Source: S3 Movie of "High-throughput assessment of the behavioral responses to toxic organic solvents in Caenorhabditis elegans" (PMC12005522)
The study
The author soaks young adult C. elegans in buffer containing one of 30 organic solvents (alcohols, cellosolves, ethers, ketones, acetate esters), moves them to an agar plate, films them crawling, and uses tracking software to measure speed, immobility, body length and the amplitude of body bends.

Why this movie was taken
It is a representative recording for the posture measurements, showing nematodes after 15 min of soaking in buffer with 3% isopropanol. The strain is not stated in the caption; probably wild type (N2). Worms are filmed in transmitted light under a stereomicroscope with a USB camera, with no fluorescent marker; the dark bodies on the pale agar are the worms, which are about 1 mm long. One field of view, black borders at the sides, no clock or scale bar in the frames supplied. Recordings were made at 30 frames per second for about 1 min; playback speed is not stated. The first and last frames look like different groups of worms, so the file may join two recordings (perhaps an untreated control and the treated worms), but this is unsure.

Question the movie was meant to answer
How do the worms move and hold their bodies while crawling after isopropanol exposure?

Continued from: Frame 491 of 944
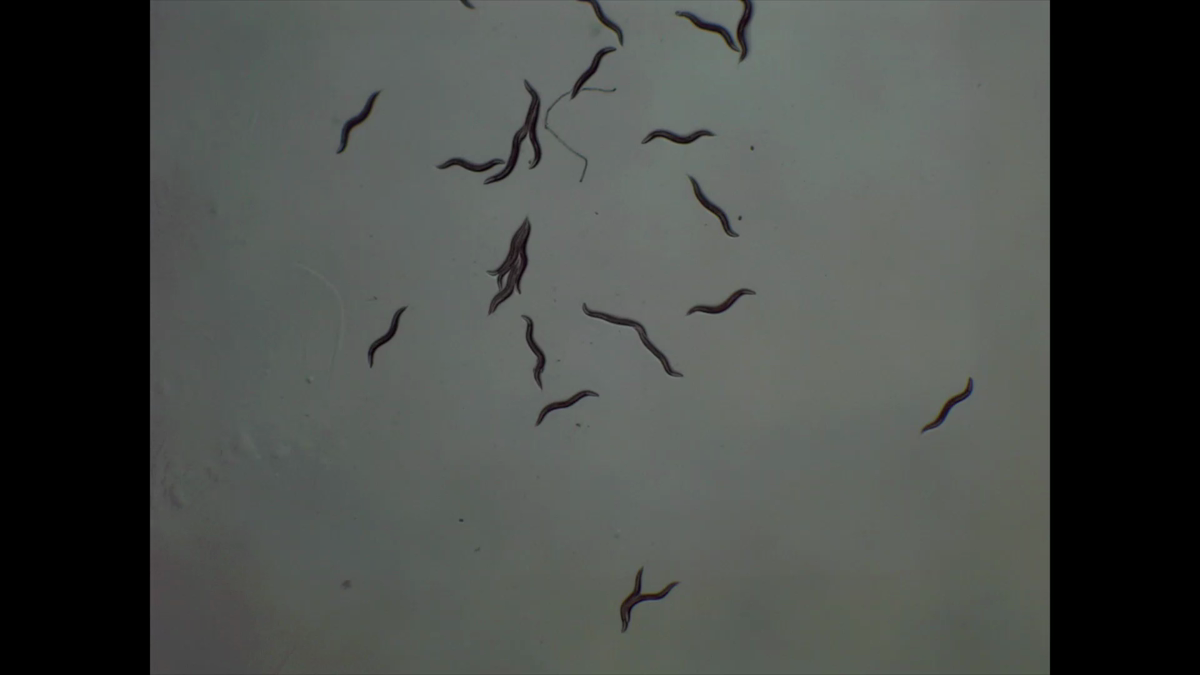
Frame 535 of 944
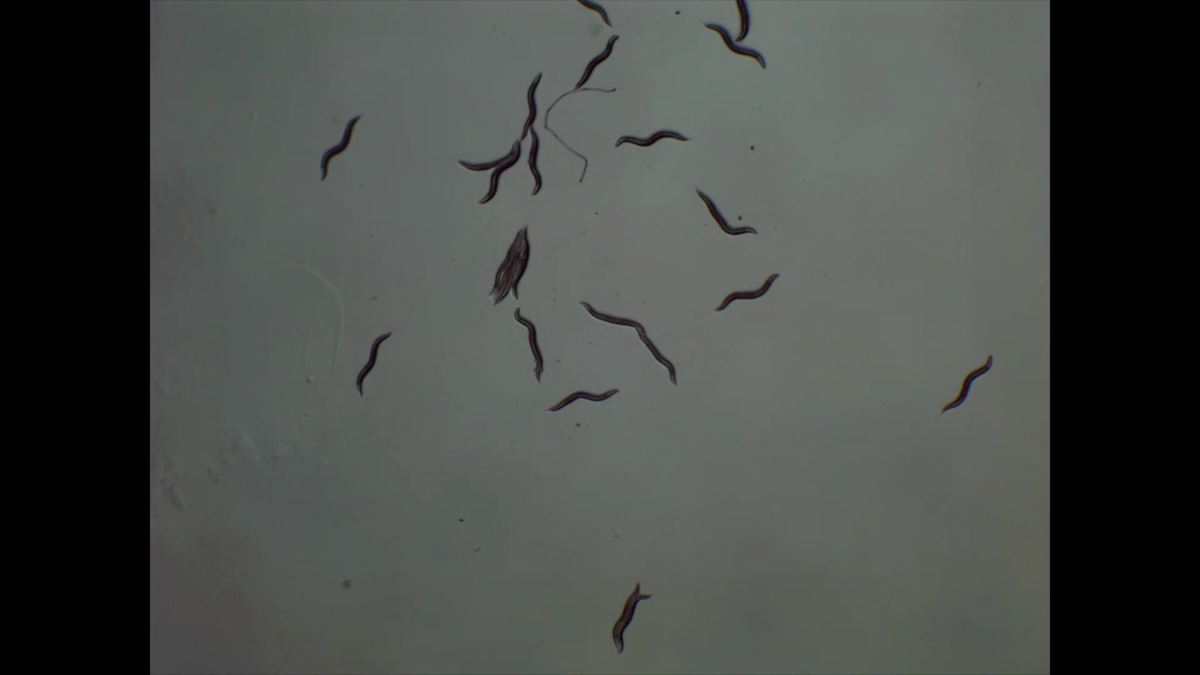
The treated worms' locomotor circuit is running, with only modestly reduced travel: isolated animals glide along their own axes by about 0.1–0.4 body length over these 44 frames, typically 0.3. A typical control would cover about 0.37 and the fastest control nearly 0.6, so the slowing is real for some animals and slight or absent in others. In the worm right of the upper cluster, an arch near the leading end becomes a mid-body arch while staying almost fixed on the agar. Its bend is therefore travelling tailward with little slip, which weakens the stalled-wave explanation for the shallow posture. Reduced motor drive or muscle excitability remains the likelier cause, though unproven.

Contact has mixed effects. The middle bundle and the lowest pair zip closer together, probably by sliding plus capillary attraction from their water films, while an overlapping pair in the upper cluster slides apart almost end to end. The long central pair barely advances, although its lower end swings, so drive persists there without useful travel.

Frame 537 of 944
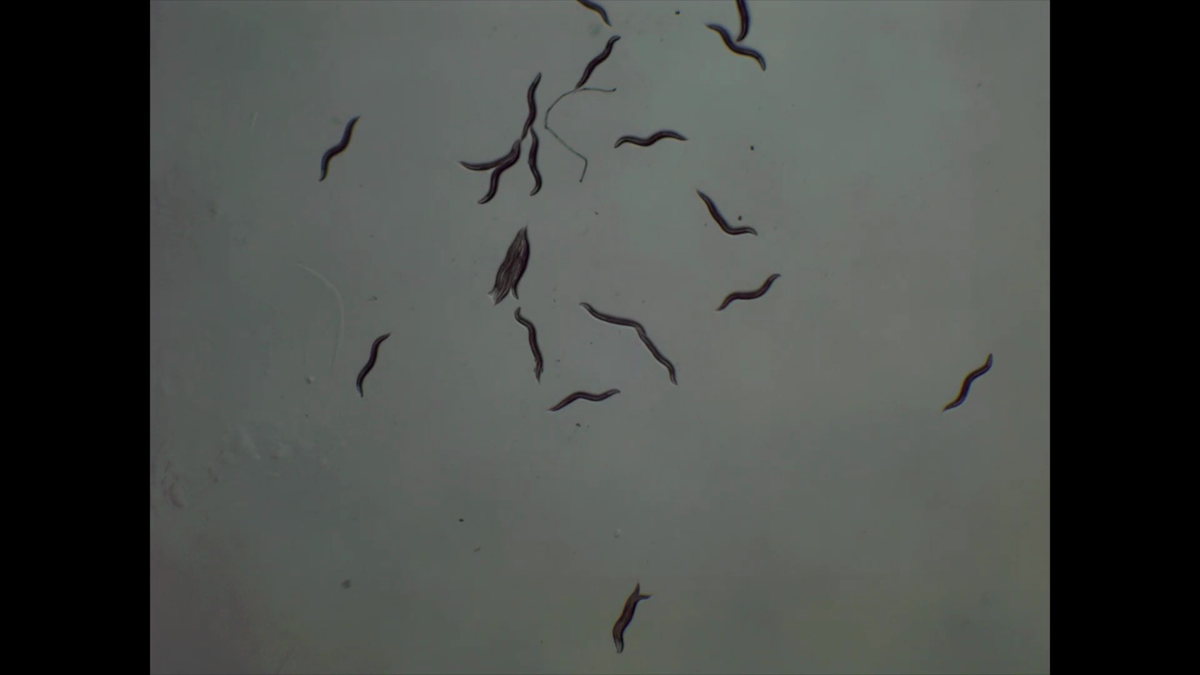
The treated worms' bending waves barely advance here, as expected: two frames are about 0.07 s if playback is real time. Several isolated worms keep their shallow S-shapes and seem to edge along their own axes by about 2–3% of body length, close to the measurement limit but compatible with the reduced pace estimated earlier. Neighbours shift in different directions, which favours propulsion by their own muscles over drift of the plate. No worm clearly reverses, turns or leaves a contact.

The middle bundle, the lowest pair and the long central pair show no clear travel. This interval is too short to tell whether they are held by contact or have weaker motor drive. The long central body narrows where tapered ends seem to overlap, supporting two worms rather than one elongated animal, so it should not be read as a solvent effect on body length.

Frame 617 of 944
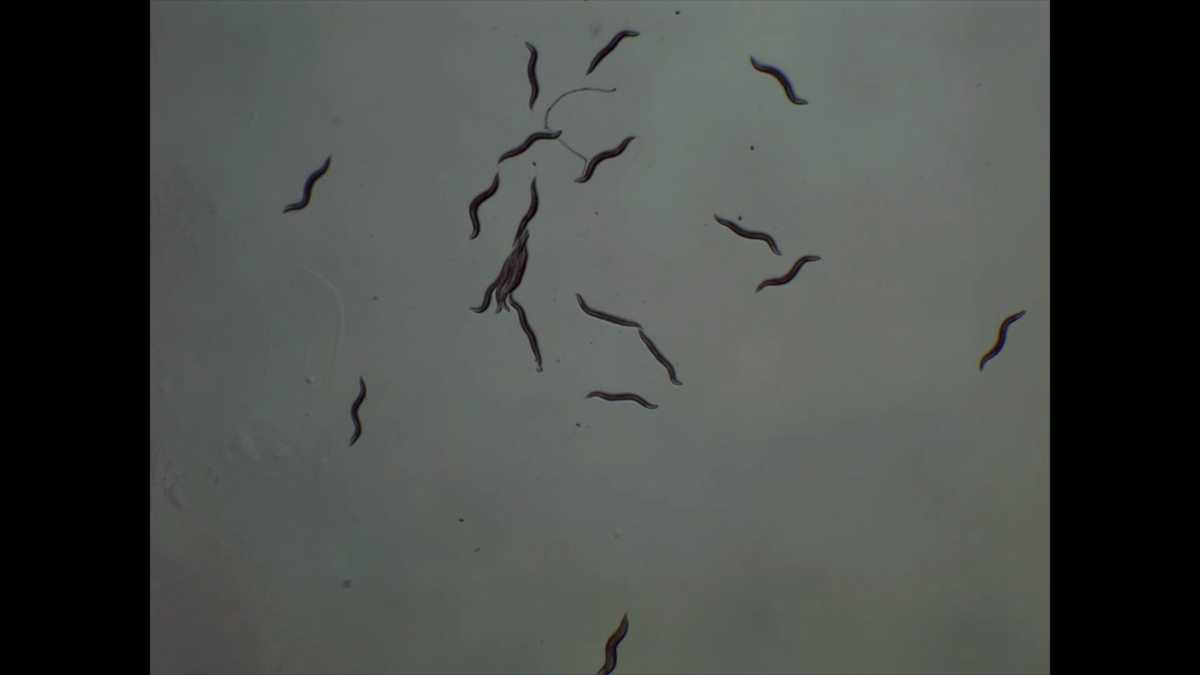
The treated worms keep producing propulsive waves at a nearly normal rhythm, but gain less ground from each. In isolated animals that can be followed, a full bend cycle takes about 46–65 frames, overlapping the controls' 43–82. Yet they advance only about 0.4–0.7 body length in 80 frames, where a typical control would cover 0.66 and the fastest about 1.1. In the worm below the long pair, each arch drifts backward on the agar by nearly 0.2 body length while the body moves forward by about a third, roughly a third of the wave lost to slip against about an eighth in controls. Shallow bends probably grip the surface less well, so isopropanol seems to reduce bend depth and thrust more than the oscillator's timing.

Contact is not a lasting trap. The four worms of the upper cluster crawl apart, and one runs into the middle bundle, whose lower ends fan out and curl; those worms are therefore active, though the bundle barely travels. The long pair draws out until its tips scarcely touch, confirming two worms. These two stay almost straight and move less than a tenth of a body length, so depression probably varies between individuals.

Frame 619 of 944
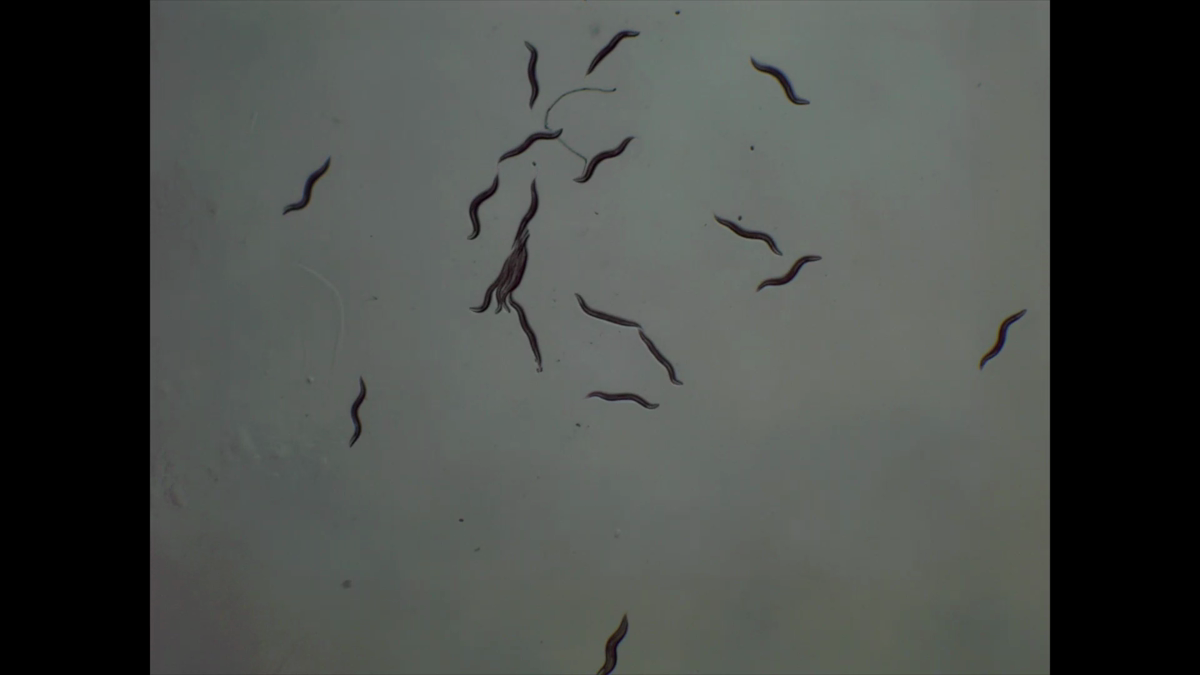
The treated worms' bending waves hardly progress, as expected in two frames (about 0.07 s if playback is real time). Several isolated animals keep the same shallow S-shapes and edge along their own axes by perhaps 1–2% of body length. That is close to the measurement limit but matches the pace of the previous 80 frames. The upper right worm and the far left worm shift in different directions while specks on the agar stay put, so plate drift is unlikely and the worms' own muscle is probably driving the movement.

The two nearly straight worms still meet at their tips, and the bundle keeps its arrangement, with no clear travel in either. No worm visibly reverses or turns. So brief an interval cannot tell weak motor drive from a pause, so it neither strengthens nor weakens the idea that isopropanol depresses some individuals more than others.

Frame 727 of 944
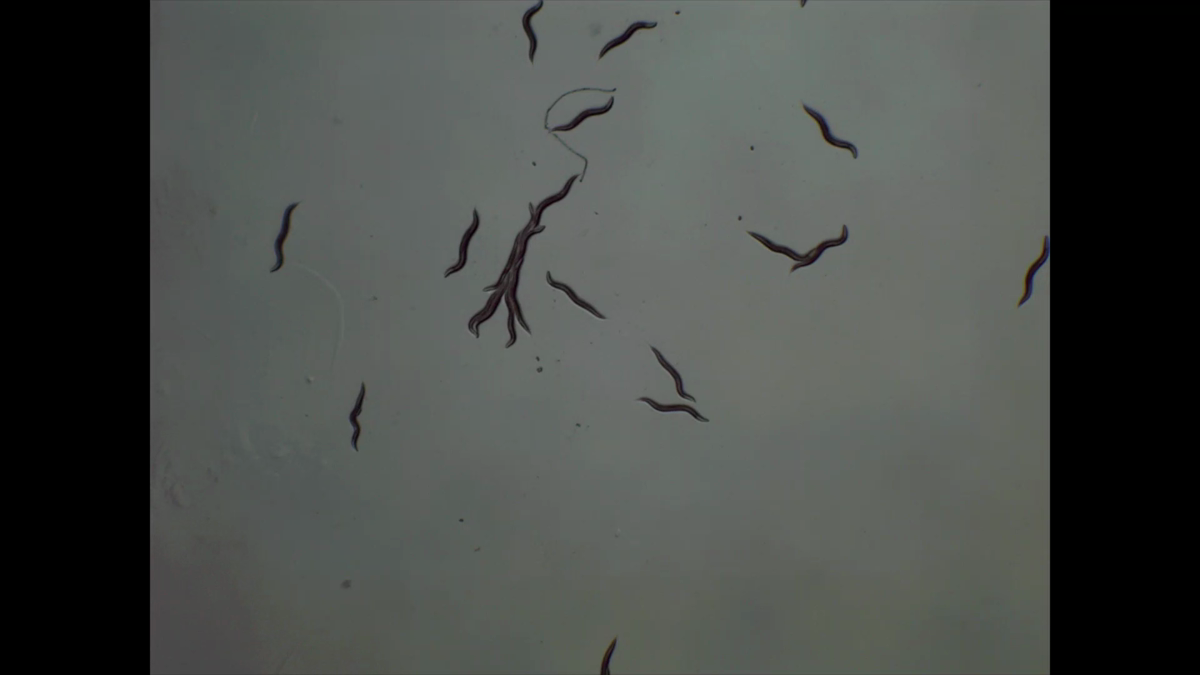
The treated worms' locomotor circuit still drives travel, unevenly. Most isolated animals advance about 0.3–0.9 body length, where a typical control would have covered about 0.9, which fits partial depression of propulsion rather than paralysis.

The lower left worm edges forward by about a quarter of its length, then its wave flips direction and it backs up to near its starting point by about frame 681. Its command interneurons probably switched to reverse, so treated worms keep that option. As it stops, a small rounded body, about egg-sized, appears at mid-body within a few frames and stays beside it. Its size and place at the vulva suggest a laid egg, though this is not certain. The worm then stays put and bends more sharply; in other work, VC motor neurons slow locomotion around egg release, but only for about a second (PMC5142809), so a longer stop needs another cause.

The two nearly straight worms part and crawl in opposite directions, so their earlier stillness was at least in part a pause or contact effect. The bundle gains worms, one sliding in from below and another into its top, probably self-propelled and held by capillary attraction. At the right, two worms collide yet keep advancing.

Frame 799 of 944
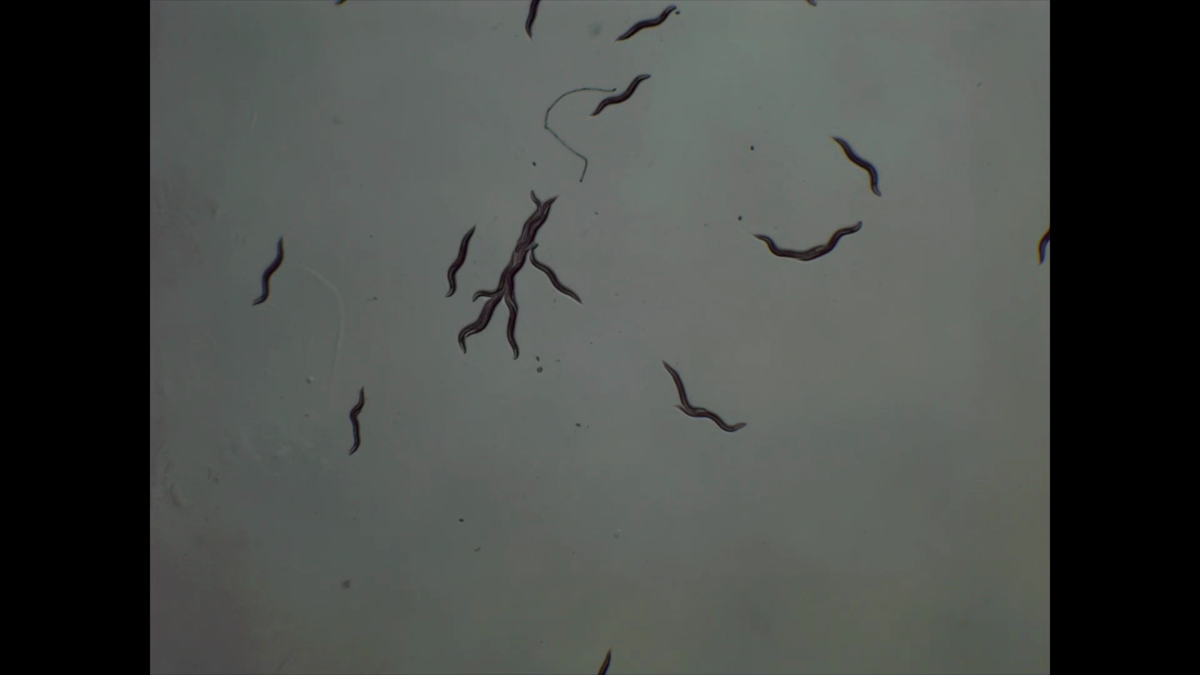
The treated worms' circuit keeps driving travel. Most isolated animals advance about 0.2–0.55 body length in 72 frames, where a typical control would have covered about 0.6, so partly depressed propulsion still fits better than paralysis. The lower left worm hardly moves and shows no renewed reversal, although its head and tail regions keep bending. Its stop now outlasts a brief switch of direction; its command circuit may be pausing, or its drive may be weaker.

Contact changes both direction and pace. Of the two worms that met at the right, each now slides only about 0.1–0.2 length as their overlapping ends zip together and the V between them opens into an arc, so contact does slow them. In the lower pair, the follower's leading end meets its neighbour and bends along it while the leader advances about half a length.

The newest bundle member slides inward, another worm crawls into its side, and lower ends push outward. Muscle-driven sliding plus capillary attraction probably explains both aggregation and rearrangement.

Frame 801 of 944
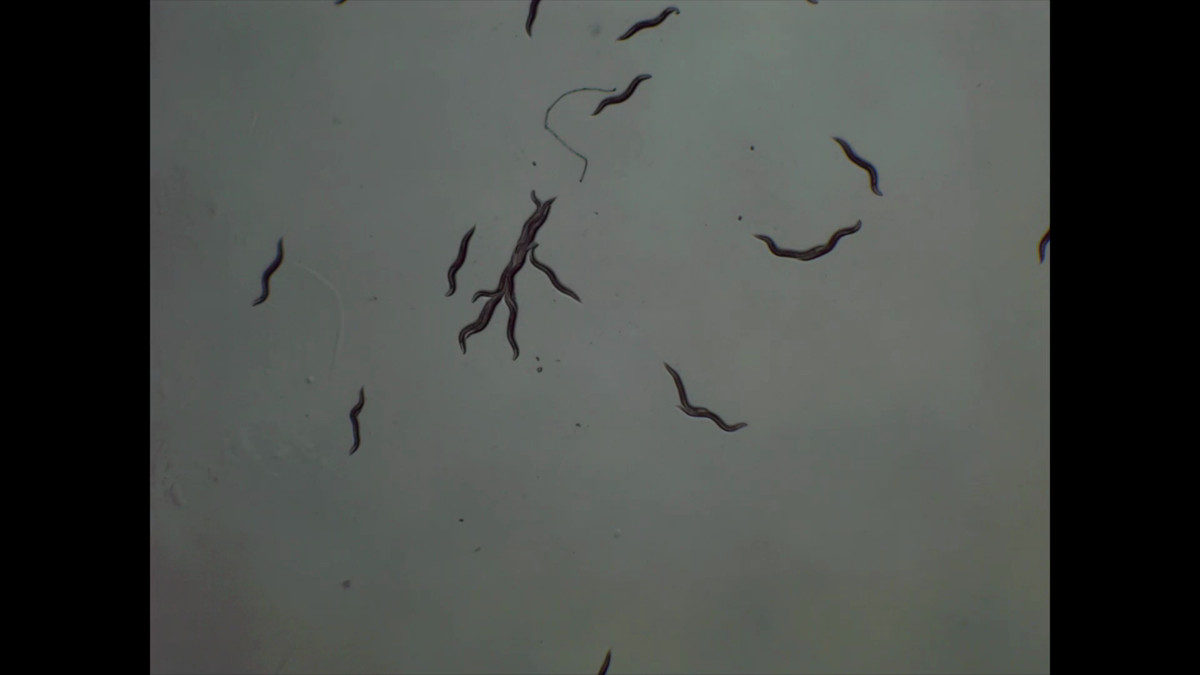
The treated worms' bending waves hardly progress, as expected in two frames (about 0.07 s if playback is real time). The two worms near the top and the lower pair keep their bends and edge along their own axes by roughly 1–3% of body length. This is close to the measurement limit but compatible with the slow crawling measured over the previous 72 frames. Specks on the agar stay put, so plate drift is unlikely and the worms' own muscle is probably driving the movement. In the lower pair, the follower's rear shifts the same way as the leader, so contact has not visibly halted it.

The overlapping pair at the right, the bundle and the lower left worm show no clear travel. At the right pair's recent pace, two frames would give less than 1% of a body length, so this stillness cannot distinguish continued slow sliding from a stall, or reveal any recovery from isopropanol.

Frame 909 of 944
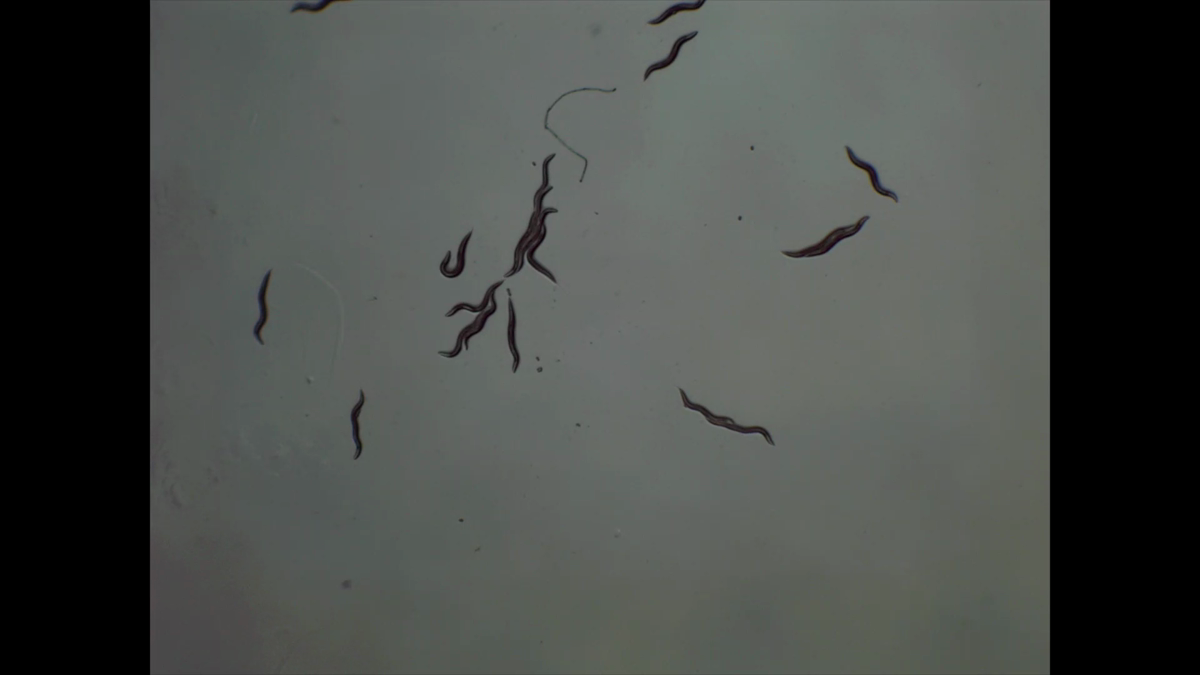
The treated worms' motor drive is now enough to break up the aggregate. Its members slide along one another: one pushes out at the top by about half a body length, the worm on its side moves farther in, and the lower worms pull away until the bundle separates into two groups and a nearly straight single worm. Muscle-driven crawling probably overcame the capillary attraction, so contact was a temporary restraint.

The worm beside the bundle backs up by about a tenth of a body length, then swings its lower end and folds it into a tight hook over the last 20–25 frames. Backing followed by a deep bend is the usual start of a reorientation turn in other work (PMC4653917), so at least one treated animal can still bend strongly and shallow bending is not a fixed muscle limit. A second treated worm, at the upper right, also switches: it crawls forward until about frame 887, then its wave flips and it backs up by about a fifth of its length.

Free worms vary: one near the top advances about 0.84 body length, close to a typical control's 0.9, while the lower left worm barely moves. At the right, the left partner slides nearly half a length until the pair lies side by side, so their earlier slow sliding was not a stall.

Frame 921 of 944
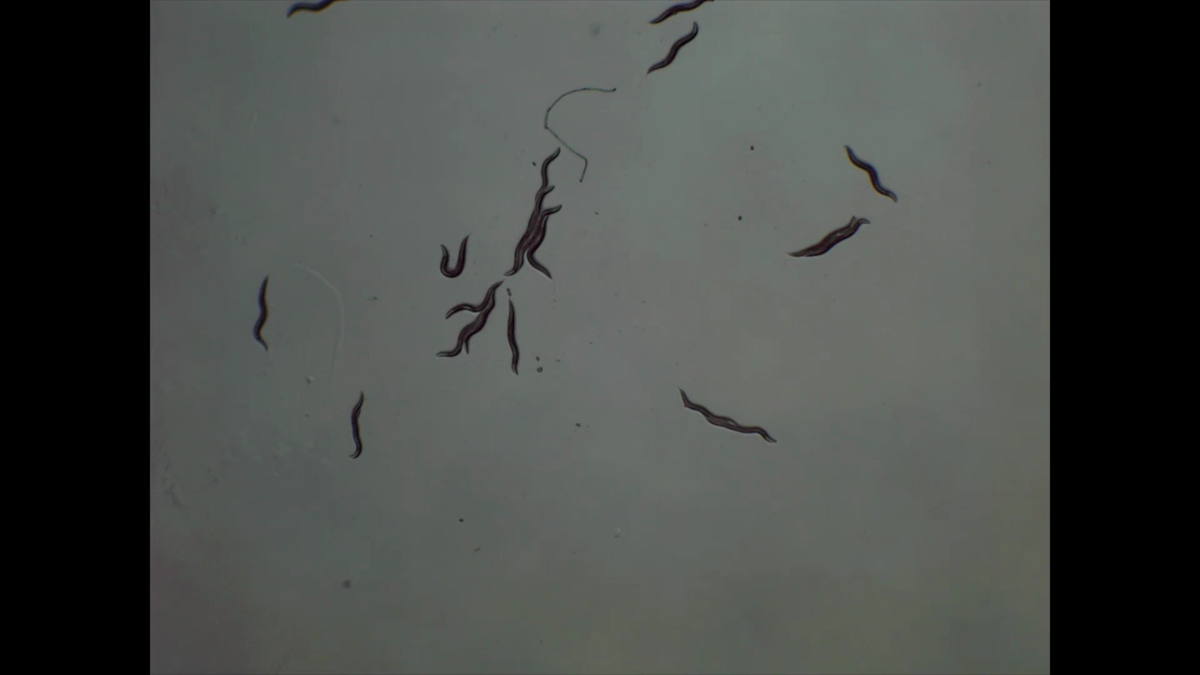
The hooked worm is now sliding through its own deep bend, as expected in a reorientation turn. Its curled end uncurls and runs back alongside the body, and its straight end follows toward the bend, so the hook becomes a U while the bend stays nearly in place on the agar. The bend is therefore passing along the body, which favours a turn over a fixed solvent-induced coil. Strong one-sided muscle contraction can evidently still be propagated in this animal, although the turn is not complete.

The far left worm and one near the top advance roughly 0.1 body length in 12 frames, the same as a typical control, so these two show no clear slowing now. The upper right worm that had been backing up now stays almost still, and the lower left worm makes no clear headway, but its lower end curls slightly, suggesting that some motor drive remains.

Members of the upper bundle push their upper ends outward while one lower end draws in, and the right-hand pair overlaps further. The worms are probably still sliding past each other under their own muscle power.

